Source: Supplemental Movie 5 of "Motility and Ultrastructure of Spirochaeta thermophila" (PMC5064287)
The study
The authors use high-temperature light microscopy, together with electron microscopy, to study the swimming and cell shape of Spirochaeta thermophila, a thermophilic, strictly anaerobic spirochete. Spirochetes carry their flagella (endoflagella) inside the cell, between the cell body and the outer membrane, inserted at both cell ends.

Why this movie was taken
It is one of a set of detail movies of live cells at 65°C, made to record cell shape and behaviour under near-growth conditions. The strain is DSMZ 6192, grown anaerobically at 65°C; no mutant or drug treatment is mentioned for this movie. Cells are in a sealed flat glass capillary on a heated upright light microscope. Single greyscale panel, no fluorescent marker; cells appear as dark thin lines on a grey background. The paper does not identify the pale rings or dark round specks. 123 frames, taken at 32 frames per second; the printed clock runs from 14:23:18.39 to 14:23:22.15, about 3.8 s. No scale bar is visible.

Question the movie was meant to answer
What, if anything, happens to the shape and position of individual cells over these few seconds, and on what time scale?

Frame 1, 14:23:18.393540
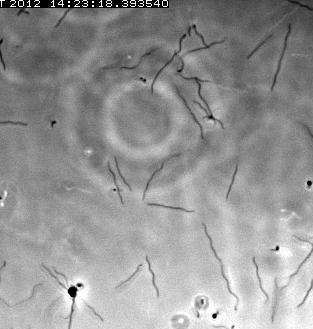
Spirochaeta thermophila is a long, thin bacterium whose swimming machinery lies inside its outer membrane. Endoflagella anchored near each cell end run along the cell cylinder. In spirochetes generally, ion-driven motors rotate these filaments, and because they are confined, their torque bends and counter-rotates the whole cell. Cell shape therefore reports flagellar activity: waves or rolling can give thrust, while ends working against each other can bend or flex the cell without carrying it forward. Motor rotation and body waves can change within tens of milliseconds, so filming at 32 frames per second near growth temperature tests whether cells reshape, travel or rest over a few seconds.

At the start, most cells are extended, with shallow undulations rather than tight coils, and their lengths differ several-fold; the longest may be undivided chains. Near the large pale ring, several cells are sharply kinked or hooked and touch or overlap, so individual ends are hard to assign. Other cells radiate from a dark body, apparently held at one end, which could leave the free end able to swing. Some cells fade along their length, probably because they tilt out of the focal plane. One frame cannot show which bends are active and which are fixed.

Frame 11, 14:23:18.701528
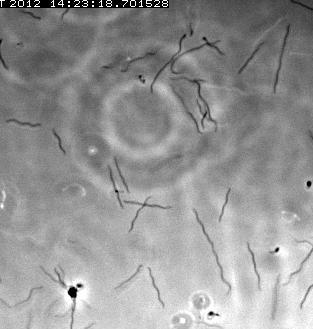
Several free cells are swimming while others stay in place, and bending and travel are separable. The cells glide lengthwise in different directions, one covering about half its length in 0.3 s and another about two-thirds, with little change in outline, so a shared fluid drift cannot explain it. Probably their end motors are coordinated, turning rotation or small waves into thrust. The long undulating cell also advances, keeping a hook at its trailing end.

Reshaping is faster but local. In the tangle by the large ring, one cell's end opens from a tight curl into a loop within about 60 ms, then into a broad hook, while a nearby cell repeatedly bends and straightens one end. At least some of the kinks are therefore active, though pulling by touching neighbours may contribute. Most cells around the dark body stay in place, but one on its lower right hooks, shortens to a spot in about 0.12 s and fades, probably by tilting out of focus.

At the left, a compact dark spot becomes an extended short cell within about 60 ms, by tipping into view or uncurling, and moves on about a quarter of its length before stopping, so thrust can switch on and off within about 0.1 s.

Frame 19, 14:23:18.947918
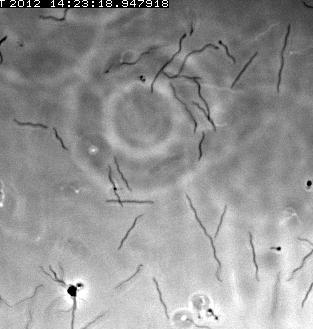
The cells now show that propulsion can be gated within tens of milliseconds. A short cell shoots out of the tangle beside the large ring, covering nearly its own length in about 90 ms, then almost stalls for the remaining 120 ms while keeping its shallow wave. Probably its end motors briefly worked together and then slowed or opposed each other, although release of elastic bend from contact with neighbours could have added to the kick.

In the same group, a long cell's hooked end straightens to a dark tip, then reappears hooked toward the opposite side within about 0.25 s. This fits a bent end gyrating through the viewing axis, as torque from endoflagella could produce, but active re-bending or contact could do the same. At its other end, a short neighbour comes apart from it.

Elsewhere the free swimmers keep their headings without visible reversal, and two crossed cells glide apart unentangled. Most cells around the dark body remain tethered.

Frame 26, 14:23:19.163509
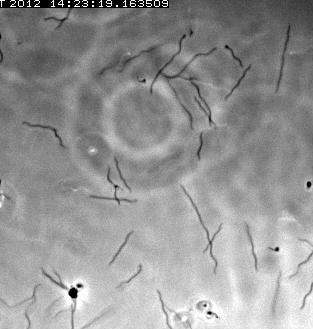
The free swimmers now cruise steadily, unlike the brief kick seen earlier. One cell below the large ring covers about a third of its length in 0.22 s with nearly equal steps between frames, and neighbours travel in opposing directions, so their thrust is self-generated. A similar cell keeps gliding while its trailing tip appears hooked, straight, then hooked again; that suggests a gyrating end, although the frame rate may undersample its rotation.

A nearby cell flexes from a smooth curve into an S while barely moving, and the one that shot from the tangle remains stalled. Probably their end motors are uncoordinated, or a surface holds them.

Another cell acquires a kink at the dark speck it touches, possibly as the gliding cell crossing its lower part drags it, though its own torque could contribute.

At the left, one cell advances until it meets another end to end. The resulting continuous outline shows that a long "chain" can be two separate cells in contact, which weakens my earlier reading of length alone.

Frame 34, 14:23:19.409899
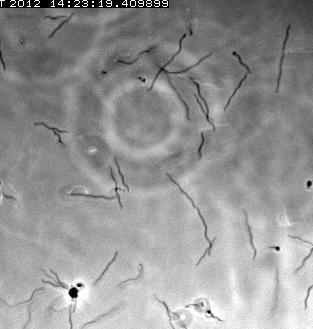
Meetings between cells here are mostly brief passing contacts, and swimmers keep generating thrust through them. At the left, the cell that made an apparent chain slides on along its heading, its tip passing the junction to form a Y, confirming two separate cells. Elsewhere a long cell and a shorter one cross in opposing directions, while the cruiser heading toward the dark body covers over half its length in even steps.

Bending proceeds without travel in others. A short cell between that body and the ring curls one end into a hook within roughly 0.1 s while its other end barely moves, with no visible neighbour pulling it, so local endoflagellar torque is the likely cause.

The kinked cell at the dark speck straightens while the glider still crosses it; elastic recoil or its own torque would fit. Around the dark body, one thick arm splays into several cells whose bases stay put, supporting tethering with mobile free ends.

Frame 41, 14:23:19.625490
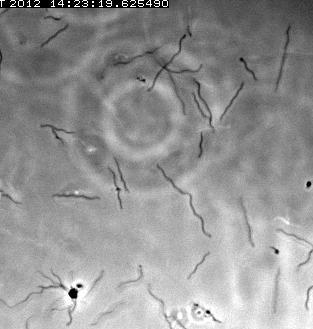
Swimming and large-scale bending now occur together in one cell. The long cell below the large ring finishes passing the shorter one and keeps advancing, but its smooth arc gains a mid-body step, most clearly over the last 90 ms. Continued travel shows that bending does not always replace thrust. Changed torque along its endoflagella is a plausible cause, but rotation of a three-dimensional bend into view would look similar.

Bends also relax quickly. The hooked cell near the dark body opens its curl within about 0.2 s while its other end stays nearly fixed. The cell at the dark speck stays nearly straight as the glider pulls clear, then steps sideways at the speck for about 90 ms and straightens again. That second, milder kink comes after the crossing contact has ended, so dragging by the glider cannot explain it; the cell's own torque against an attachment is more likely.

At upper right, an apparently single angled cell separates into two that travel on different headings. The cruiser nears the dark body without visibly attaching, fading probably as it leaves focus.

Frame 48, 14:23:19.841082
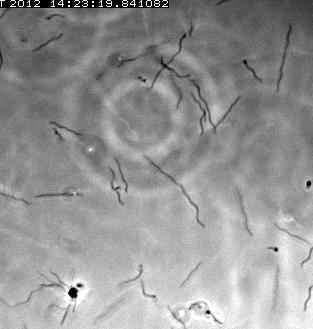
Reversal of swimming is now the main event. A short cell beside the large ring, apparently the one that shot from the tangle and stalled, waits about another 60 ms while its far end bends, then travels back with a wavy body by nearly its own length in about 0.15 s. It does not turn around; the end that trailed now leads. Probably its two sets of end motors switched rotation sense, with the bend marking the transition, though elastic recoil could contribute.

The long cell keeps advancing while its mid-body step smooths out, mostly within 60 ms, so that bend was transient. Near the lower debris, a cell's tail hooks, opens and hooks again within about 0.15 s, fitting either a gyrating end or active flexing.

The cell at the dark speck kinks again, more sharply than before, although no cell crosses it. This adds to the case for its own torque against an attachment at the speck, though a parallel neighbour lies close beside it.

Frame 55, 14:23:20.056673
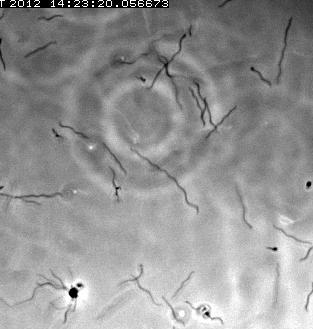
Bending torque at an attachment now persists without a neighbour. The cell that had lain parallel to the one at the dark speck swims clear by about half its length in roughly 0.15 s, bending its trailing tip as it goes. The lower half of the cell left there still goes from S-shaped to short and upright in about 30 ms, pivoting at the speck. This strengthens the case for its own endoflagella as the driver; the shortening probably reflects tilt out of plane.

Near the dark body, a sharply angled cell opens into a shallow S within about 60 ms, then largely keeps that shape while its upper end lies across a hooked neighbour. Motor torque may have dropped or changed sense, letting the elastic cell cylinder recoil, though contact could have helped.

The long cell below the ring keeps advancing while its trailing hook flips between sideways and downward, sometimes between successive frames. That favours a gyrating end over a fixed bend, with rotation too fast to resolve at this frame rate. At the left, two cells overlap while sliding in opposite directions, again mimicking one long cell.

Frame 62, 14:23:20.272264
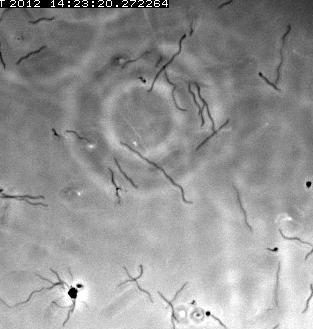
One cell reverses quickly without turning round. The parallel neighbour that had left the cell at the dark speck swims back by about a third of its length within roughly 0.1 s, its former trailing end now leading. Probably both end motors switched sense almost together, with no long stall.

Rapid bending goes on elsewhere. Beside the large ring, the cell hanging from the tangle keeps a smooth arc while its tip swings, then gains a mid-body kink and a sideways hook within about 30 ms. Its lower end hardly travels, so its endoflagella are probably twisting a held cell, although rotation of a three-dimensional bend or a tug within the tangle could look similar.

Near the dark body, the S-shaped cell slides through its hooked neighbour: its front emerges beyond the crossing as its rear withdraws, while the neighbour keeps its bend. The contact is therefore no firm attachment, and thrust survives it. A straight swimmer right of the ring advances about a third of its length past another cell's stationary end, and the pair at the left keeps sliding apart. At upper right, the long cell bends its upper end before a short swimmer reaches its lower end, so the bend starts far from that contact.

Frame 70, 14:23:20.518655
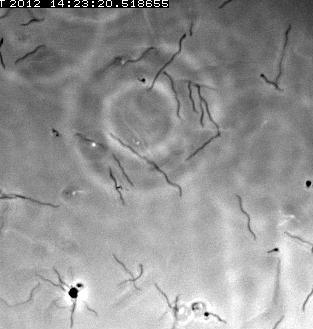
Bends formed in the last interval relax as fast as they arose. The cell hanging from the tangle loses its kink and sideways hook within about 30 ms and returns to a shallow arc, while its upper end stays put. Its torque probably dropped or changed sense, letting the cell cylinder recoil, though rotation of a bend in depth remains possible.

Swimming continues elsewhere. The cell near the dark body slides on by about a third of its length, straightening as its rear nearly clears the neighbour, which keeps its hook. The straight swimmer right of the ring advances similarly until its rear meets the other cell's end, mimicking one sharply bent cell.

Thrust is not constant: the cell that reversed beside the dark speck has nearly stalled, and the short cell at upper right kinks where it crosses the long one, with little progress.

One long arm at the dark body now ends well short of the cluster, its near end curved upward. It was probably loosely overlapping, so my tethering reading does not fit every arm. On the body's lower right, a short arm comes into view and lengthens within about 0.2 s, probably by tilting back into focus where an earlier one faded.

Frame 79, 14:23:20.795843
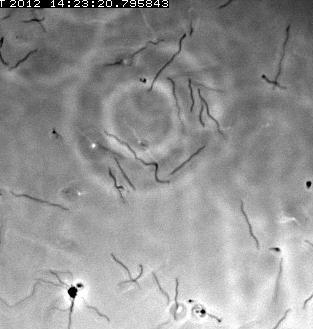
The long cell below the large ring has now largely traded travel for bending. Over about 0.15 s its trailing half builds from a shallow arc into a near right-angled step, drawing the rear closer while the front barely advances and the contour stays roughly as long. The hooked tip keeps flipping between sideways and downward as the step grows. Torque at that end is therefore probably still acting while the front gives less thrust, leaving the flexible cell to buckle; a three-dimensional bend rolling into view could add to the effect.

The straight swimmer right of the ring pulls clear of its neighbour's end by nearly half its length, still straight, so thrust needs no large visible wave. The cell crossing the hooked neighbour near the dark body has almost stopped, although it slid freely before. I called that contact no firm attachment; it may still hold the cell's rear weakly, or its motors may simply have slowed.

At the dark body, one lower arm looks longer, probably by tilting into focus or sliding outward rather than by growth.

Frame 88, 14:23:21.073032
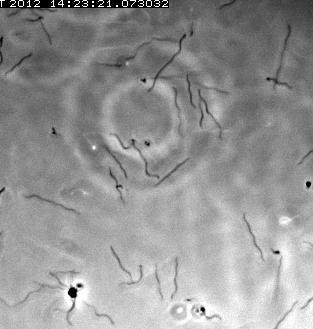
The long cell below the large ring buckles further instead of recovering. Its right-angled step near the rear opens within about 60 ms. A mid-body bend then sharpens over 0.2 s into a peak with a dark tip, bringing the ends about a fifth closer while the front slips slightly back. Probably thrust from the rear is pushing against a front that has stopped or reversed, so the cylinder folds at its most flexible point. The dark tip may be a stretch seen end-on, but the two arms move almost independently, so this could instead be a hinge between two undivided or touching cells.

The straight swimmer brushes this cell's tail and still advances by nearly half its length, unbent. Above the small ring, another cell swims away by about half its length. In the last 90 ms the cell lying beside the one at the dark speck starts off again, away from the speck, after a long near-stall. The cell crossing the hooked neighbour resumes sliding and its rear comes almost free, which argues against firm holding.

The dark body's lower-right arm lengthens, then hooks and looks shorter again, supporting tilt or bending over growth.

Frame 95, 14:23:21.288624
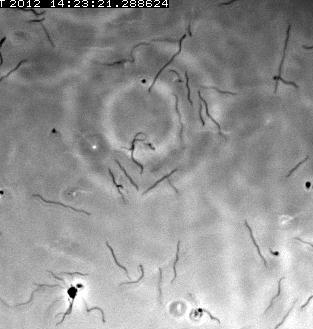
The long cell below the large ring now folds over on itself. The peak at its middle tightens into a small loop within about 60 ms, and a dark strand from it briefly reaches a compact dark spot beside it, probably a second cell seen end-on. The strand then rises and curls over above that spot. Meanwhile the former front arm shrinks to a faint stub and the rear end keeps moving inward with its tip still hooking. Probably both ends are driving inward, or their unequal torque is twisting the flexible cylinder until it writhes into a loop. Contact with the spot could help, tilt may exaggerate the shortening, and two touching cells sliding past each other remain possible. In the last 30 ms the spot begins to extend as a short filament.

The straight swimmer advances by about 40% of its length, so the folding is not a fluid effect. The cell beside the one at the dark speck reverses again, coming back by nearly half its length without turning round. The cell near the dark body slips completely clear of its hooked neighbour, further evidence against firm holding. Beside the ring's upper right, a faint extended cell becomes wavy, then appears as a short arch in the last 30 ms, through active bending or tilt.

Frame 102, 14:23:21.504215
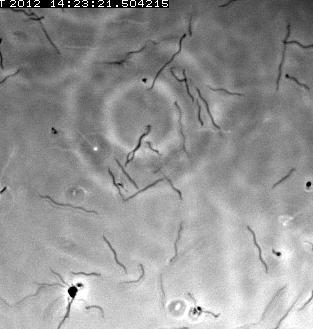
The long cell below the large ring has gone from folding to winding on itself. Over about 0.15 s its two halves close together like a zip, from a Y with a small loop at the bend to a compact, thicker rod roughly half the extended length. A narrow loop at one end and split strands at the other suggest one hairpinned cell, which weakens the two-cell alternative, though strand crossings are barely resolved. Probably torque from its two ends is twisting the folded cylinder into a plectoneme, as an over-twisted rope coils. By the last 30 ms the rod becomes wavy and its open end parts into a small eye, so the strands are not rigidly bonded. The compact spot beside it has meanwhile opened into a short, separate cell, so it is a neighbour rather than part of the fold.

Swimmers nearby cover about 40–55% of their length, still straight. At upper right the short cell that stalled across the long one swims clear. At the dark body, one upper cell slides outward by about a third of its length, another sign that not every arm is tethered. The arm directly below straightens, while the lower-right arm stays strongly hooked.

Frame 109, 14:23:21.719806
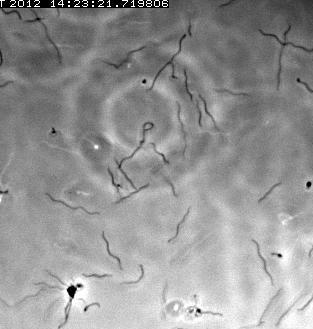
The folded long cell now partly unwinds at one end while staying looped at the other. Over about 0.2 s one strand extends below the wound section as a thin single arm and reaches its straight neighbour, while the shorter strand withdraws to a brief stub. In the last 30 ms the dark upper tip appears as an open loop, probably because that loop rotates into view. This supports one hairpinned cell: one end probably regains outward thrust and pulls out, while stored twist holds the bend. The short cell beside it touches the wound section for about 0.1 s, looking like a second leg, then separates; it could have disturbed the winding, but the loop outlasts the contact. The winding is thus at least partly reversible.

To the ring's right, another cell bends deeply within about 60 ms, then straightens as quickly. Above it, a hooked short cell swings from one neighbour across to a longer one and hangs from it, suggesting brief, changeable contacts.

Swimming continues: at upper right a cell slides across the long one, and the upper cell leaving the dark body advances by about 40% of its length.

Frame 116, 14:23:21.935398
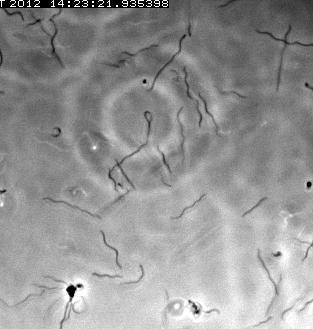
The folded long cell keeps unwinding from one end, and the loop left at its bend now appears to spin. The short strand peels off the wound section as a side stub, then merges into it, while the single arm lengthens past the straight neighbour. Loop-to-tip distance grows by about a third or more, though the tip now blends with the cell at the dark speck. The loop goes from open to a dark, edge-on rod and partly open again within about 60 ms. Endoflagellar torque is therefore probably still turning the stem while thrust in the arm pulls stored length out, although the loop could instead be flexing shut.

The hooked cell has left the longer one it hung from, confirming a brief contact. At left, a compact dark spot opens into a small C-shaped cell within about 30–60 ms, by tilting into view or uncurling. At the dark body, the bent lower-right cell curls into a small ring within about 0.15 s and then shows as an open C, so coiling is not confined to the long cell.

Swimming remains strong: one straight cell advances by over half its length. Below the large ring, another pulls clear of a neighbour's end, dissolving the angled outline the two had made.

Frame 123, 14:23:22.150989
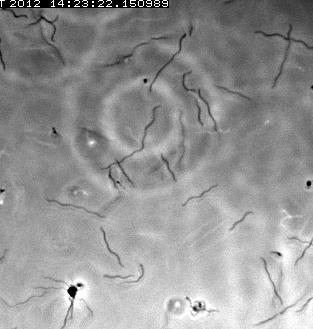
The folded long cell springs open and swims on, so its hairpin was a reversible shape. The loop opens into a right-angled hook within about 30 ms, and over the next 0.1 s the cell extends into a gently wavy line. Its other end straightens, slides past the straight neighbour and separates from the cell at the dark speck. The continuous outline favours one flexible cell over two. Probably the opposing torque eased or reversed, letting stored bend and twist recoil while one end pulled, after roughly a second of buckling and winding.

Other cells are still changing. Right of the ring, one cell's upper end hooks within about 90 ms and stays hooked. The small C-shaped cell at left returns to a compact spot in about 30 ms, by tilting or curling. Two swimmers advance about 40% and 60% of their lengths in opposite directions, the faster ending visibly wavy.

Over the whole movie, cells reshape within tens of milliseconds, but travel and large folds play out over tenths of a second to about a second.

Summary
*Spirochaeta thermophila* moves by turning endoflagella confined beneath its outer membrane. In other spirochetes the motors at the two ends must turn in opposite senses for smooth swimming; turning in the same sense cancels the torque or twists the cell (PMC7225975). The same rule would fit the thrust and bending here. From the start, free swimmers glided in different directions, many nearly straight, while other cells stayed in place and flexed. A short cell kicked out of the tangle by 18.95, stalled, then swam back without turning around by 19.84. A cell beside the dark speck swam off and came back twice (about 19.9–20.15 and 21.0–21.2). Cells crossed or met end to end and usually slid apart, so some apparent long chains were only contacts. The cell at the dark speck kinked repeatedly (19.16–20.06), even after its crossing neighbour left, and several arms stayed at the dark body while others slid away or came in and out of view. The clearest sequence was in one long cell. It swam extended until about 20.5, buckled by 20.80, folded by 21.29, wound on itself by 21.50, unwound from 21.72 and was extended again by 22.15.

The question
The movie answers this clearly for visible shape and position, but only partly for mechanism. Individual cells bend, hook and straighten within about 30–100 ms, one to three frames. Swimmers travel about a third to two-thirds of their length in 0.2–0.3 s; one steady cruiser held about two body lengths per second. Reversal took from about 0.1 s, in the cell beside the speck, to most of a second, in the short cell that stalled first. Folding with recovery took more than a second. The long cell shows this best: extended at 20.27, folded at 21.29, extended again at 22.15. Not every cell changes: one beside the large ring's upper edge keeps nearly the same place and zigzag outline throughout. Without a scale bar or visible flagella, speed in micrometres and motor state stay unknown, and some quick changes may be rotation or tilt.

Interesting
1. The long cell wound into a rope-like hairpin and reopened (20.80–22.15), although spirochete bodies have been described as elastic but not flexible enough to buckle (PMC7225975). This could be torsional buckling under opposing end torques, with elastic recoil. A second short cell came into focus beside the fold and touched it, so contact may have helped. I am fairly sure of the reversible folding, but moderately sure it is one cell and unsure of the cause. Membrane or cell-body labelling with three-dimensional high-speed imaging, plus a non-motile mutant if obtainable, would test it.

2. Two cells reversed end for end, one after a long stall (18.95–19.84) and one almost at once (20.03–20.15). The end motors may switch separately, with a variable delay. In spirochetes longer than about 10 µm, diffusion of the signal protein CheY is thought too slow to coordinate the ends (PMC7225975), so quick reversals would need another link. Reversal is likely, though the short cell's identity in the tangle is less certain. Tracking isolated cells, with marked ends and chemical stimuli, would show how often stalls precede reversals.

3. Nearly straight cells swam well, while the long cell's tip flipped between successive frames (20.06, 20.80). Thrust may come from fast rolling and end gyration that 32 frames per second undersamples; bent ends are known to gyrate in swimming *Leptospira* (PMC7225975). I am moderately confident. Filming at several hundred frames per second with a marker on the cell surface would measure rotation against speed.

